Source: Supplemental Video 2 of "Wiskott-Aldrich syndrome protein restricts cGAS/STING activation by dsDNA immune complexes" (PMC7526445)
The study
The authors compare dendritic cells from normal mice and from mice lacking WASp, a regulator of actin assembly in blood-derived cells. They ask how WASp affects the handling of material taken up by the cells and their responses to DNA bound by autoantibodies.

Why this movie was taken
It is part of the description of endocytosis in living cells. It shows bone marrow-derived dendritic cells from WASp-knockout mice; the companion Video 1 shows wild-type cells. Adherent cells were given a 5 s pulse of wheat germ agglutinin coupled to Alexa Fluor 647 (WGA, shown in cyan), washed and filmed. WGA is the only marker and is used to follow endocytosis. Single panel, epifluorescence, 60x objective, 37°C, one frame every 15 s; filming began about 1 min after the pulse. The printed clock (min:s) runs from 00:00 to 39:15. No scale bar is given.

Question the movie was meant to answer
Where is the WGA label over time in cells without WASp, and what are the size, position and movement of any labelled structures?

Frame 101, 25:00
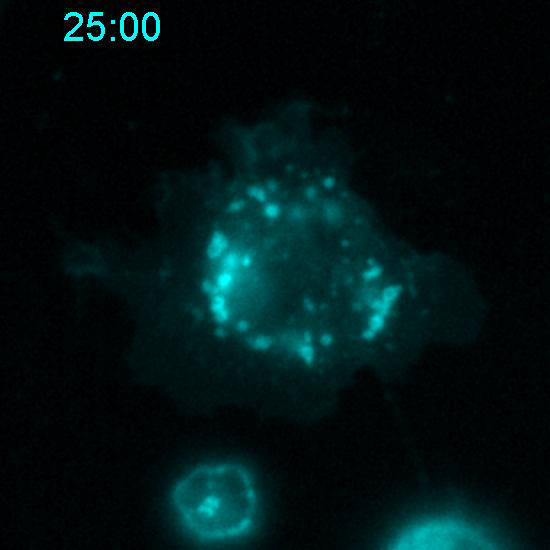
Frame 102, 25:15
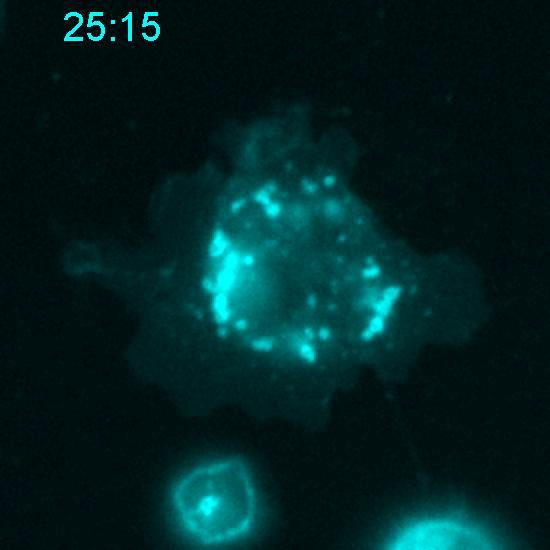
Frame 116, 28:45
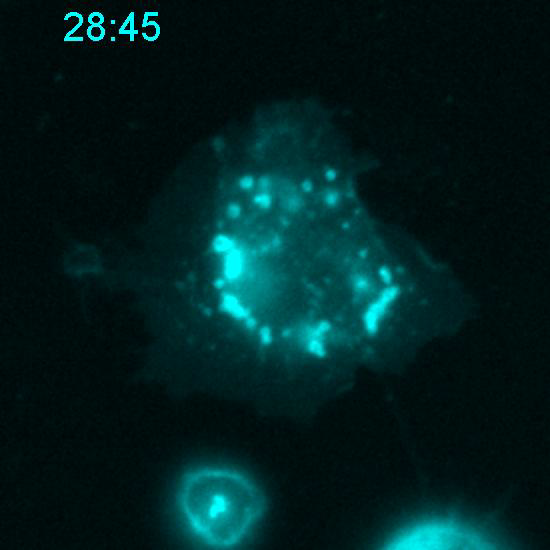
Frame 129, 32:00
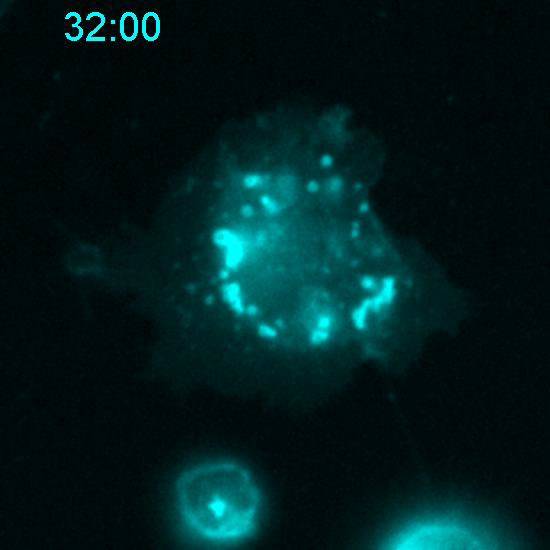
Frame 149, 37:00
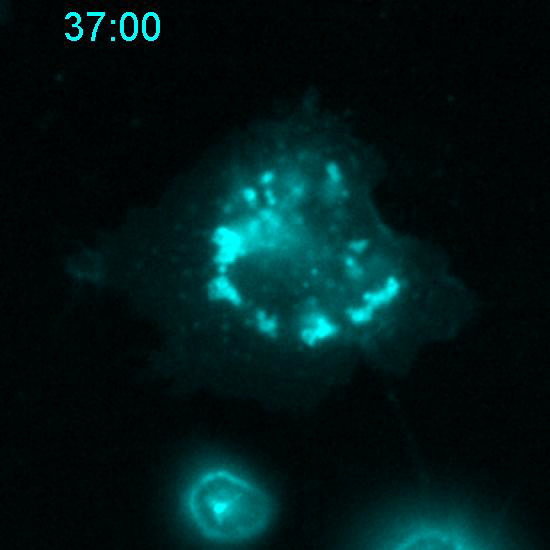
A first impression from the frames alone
Large WGA clusters line up end to end along the cell-body/lamella boundary, and the strand-side bar becomes tangential to it. Seen: the strand-side compartment is a short bar pointing outward around 16:45. It is more upright by 19:00, oblique at 23:30-28:45 and a tangential arc by 34:45-39:15. Broad-edge clusters lie on the same curve. The notes explain this as docking between endosomes, but docking alone does not predict a shared tangential alignment. Inference: a curved scaffold at the boundary, such as an actomyosin arc, intermediate filaments or bent microtubules, may hold and orient the compartments. Losing WASp might change that barrier rather than only slow vesicle scission. The rounded shape of the thick body could by itself impose the curve.

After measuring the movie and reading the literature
Long endosome chain lies along the cell-body edge
In one dendritic cell lacking WASp, swollen endosomes join into a long chain along the edge of the thick cell body, but the chain was built piece by piece rather than turned, and most shorter clusters near the same edge point across it, so no shared aligning structure is shown.

No filament marker, drug treatment or second knockout cell exists here, so what holds these endosomes in place is untested. The proposed scaffold is also not supported by what can be counted.

In this WASp-deficient dendritic cell, WGA taken up from the surface collects in endosomes that swell and gather in a ring inside the edge of the thick cell body. One strand-side bar does come to lie along that edge: its median angle to the tangent falls from 62° (frames 60-73) to 3-5° (95-133), then 12°. Measured against the body contour it is less exact, 24-41° in frames 126-146. The display step at frames 101/102 is not the cause, since alignment precedes it.

The bar did not turn. A new limb grows along the margin from the outer end of a radial limb, and the radial limb then separates as a spot. Later the bar is a beaded chain that breaks and rejoins.

Nor is the alignment shared. Of 12 elongated tracks in frames 95-158, 5 lie within 30° of the tangent, 2 are oblique and 5 are near-radial. Four of five long tracks but only one of seven short ones are tangential, and the long ones may be only two or three independent objects. The bottom cluster of the arc is radial for most of the period.

Lack of space can account for the long chain. Bright endosomes are nearly absent from the lamella, and with the bar left out their ring has a radial SD of about 14 px. Random 60-70 px rods in such a band have medians of 11-19°. This model does not explain everything: short clusters are more radial than predicted (59-73° in 5 of 7), and the bar is closer to the tangent than the model's median. Space is therefore a sufficient, unproven explanation for one chain, and chance remains possible. Spots do not move preferentially along the margin, in a test that detects moderate simulated preference but could miss a local one.

The wild-type movie has small puncta in loose arcs and no lasting bar; one cell per genotype allows no claim about WASp and a barrier.

The paper reports enlarged, peripheral, poorly motile endosomes, and Figure S4C prints frames showing the ring and bar, without discussing orientation. Endosome aggregation on actin loss is known (PMC3098849). What remains is a description of one chain assembling along one cell-body edge.

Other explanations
1. Curved scaffold (actomyosin, vimentin or bent microtubules), about 12%. For: the bar stays near-tangential for about 15 minutes, closer than the space model's median; the new limb grows along a faint pre-existing curve. Against: 5 of 12 elongated tracks near the same boundary are near-radial; spot motion has no tangential preference (rms over 4 frames radial/tangential 2.96/3.05 and 3.03/3.07 px). The same motion test finds a tangential preference in synthetic data when radial steps are 1.1 or 0.6 against 1.6 px tangential (2.41/3.33 and 1.54/3.12) and none when equal (3.37/3.25). It would miss a weak bias or one confined to the bar.
2. One continuous tubule or a rotating compartment, about 8%. For: continuous hook and bar at frames 71-80. Against: beading, splitting and rejoining. WGA cannot distinguish fused from touching membranes.
3. Chance arrangement of a few objects, about 20%. For: perhaps 2-3 independent long objects, and mixed orientations overall (5 tangential, 2 oblique, 5 radial). Against: persistence of the bar.
4. Imaging artefact, about 5%. For: display step, saturation, defocus. Against: alignment precedes the step.
Change of barrier caused by WASp loss: not testable with 1 cell per genotype. The wild-type ring is looser (CV 0.30-0.39 against 0.16-0.23), but that cell is larger and its spots smaller.

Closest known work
Nearest: PMC3098849 (opened): latrunculin B makes early endosomes fuse and aggregate into enlarged vacuole clusters that separate on washout. Same: clustering when actin is lost. Different: drug treatment, other cells, no alignment with a boundary in the passages read. Source PMC7526445 (opened): same large, peripheral, slow endosomes in the same cells; no orientation. PMC3380866 (opened): actin or Arp2/3 loss enlarges endosomes, and elongated WASH structures proved to be crescent domains, not tubules. PMC9888482 (opened): FAM21-null dendritic cells have enlarged early endosomes. PMC12143387 (opened): Syntaxin17 loss in fly cells traps lysosomes in peripheral clusters; different cause. PMC8487646 (opened): Rab7b links lysosomes to myosin II in dendritic cells, which makes a scaffold plausible but does not show bars in the passages read. PMC5560663 (abstract only): actomyosin arcs in T cells. What is left as new is descriptive: piecewise assembly of 1 chain along the cell-body edge in 1 cell. Ten searches returned no report of it.

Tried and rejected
Pooled per-frame percentages as evidence that only long objects align (over 48 px in frames 95-158: 86% within 30°): replaced by object counts, because the bar supplies many of those frames. Band width including the bar: re-measured without it. Thick-body contour for the tangent: pulled by the bar's halo, kept as a cross-check that gave worse alignment at 126-146. Motion test without a positive control: control now run. Fixed-box intensity as proof of material transfer: rejected. Wild-type orientation control: threshold-dependent (50% or 38% within 30°). Wild-type motion: dominated by whole-cell contraction. No pixel size is given, so lengths are in pixels.

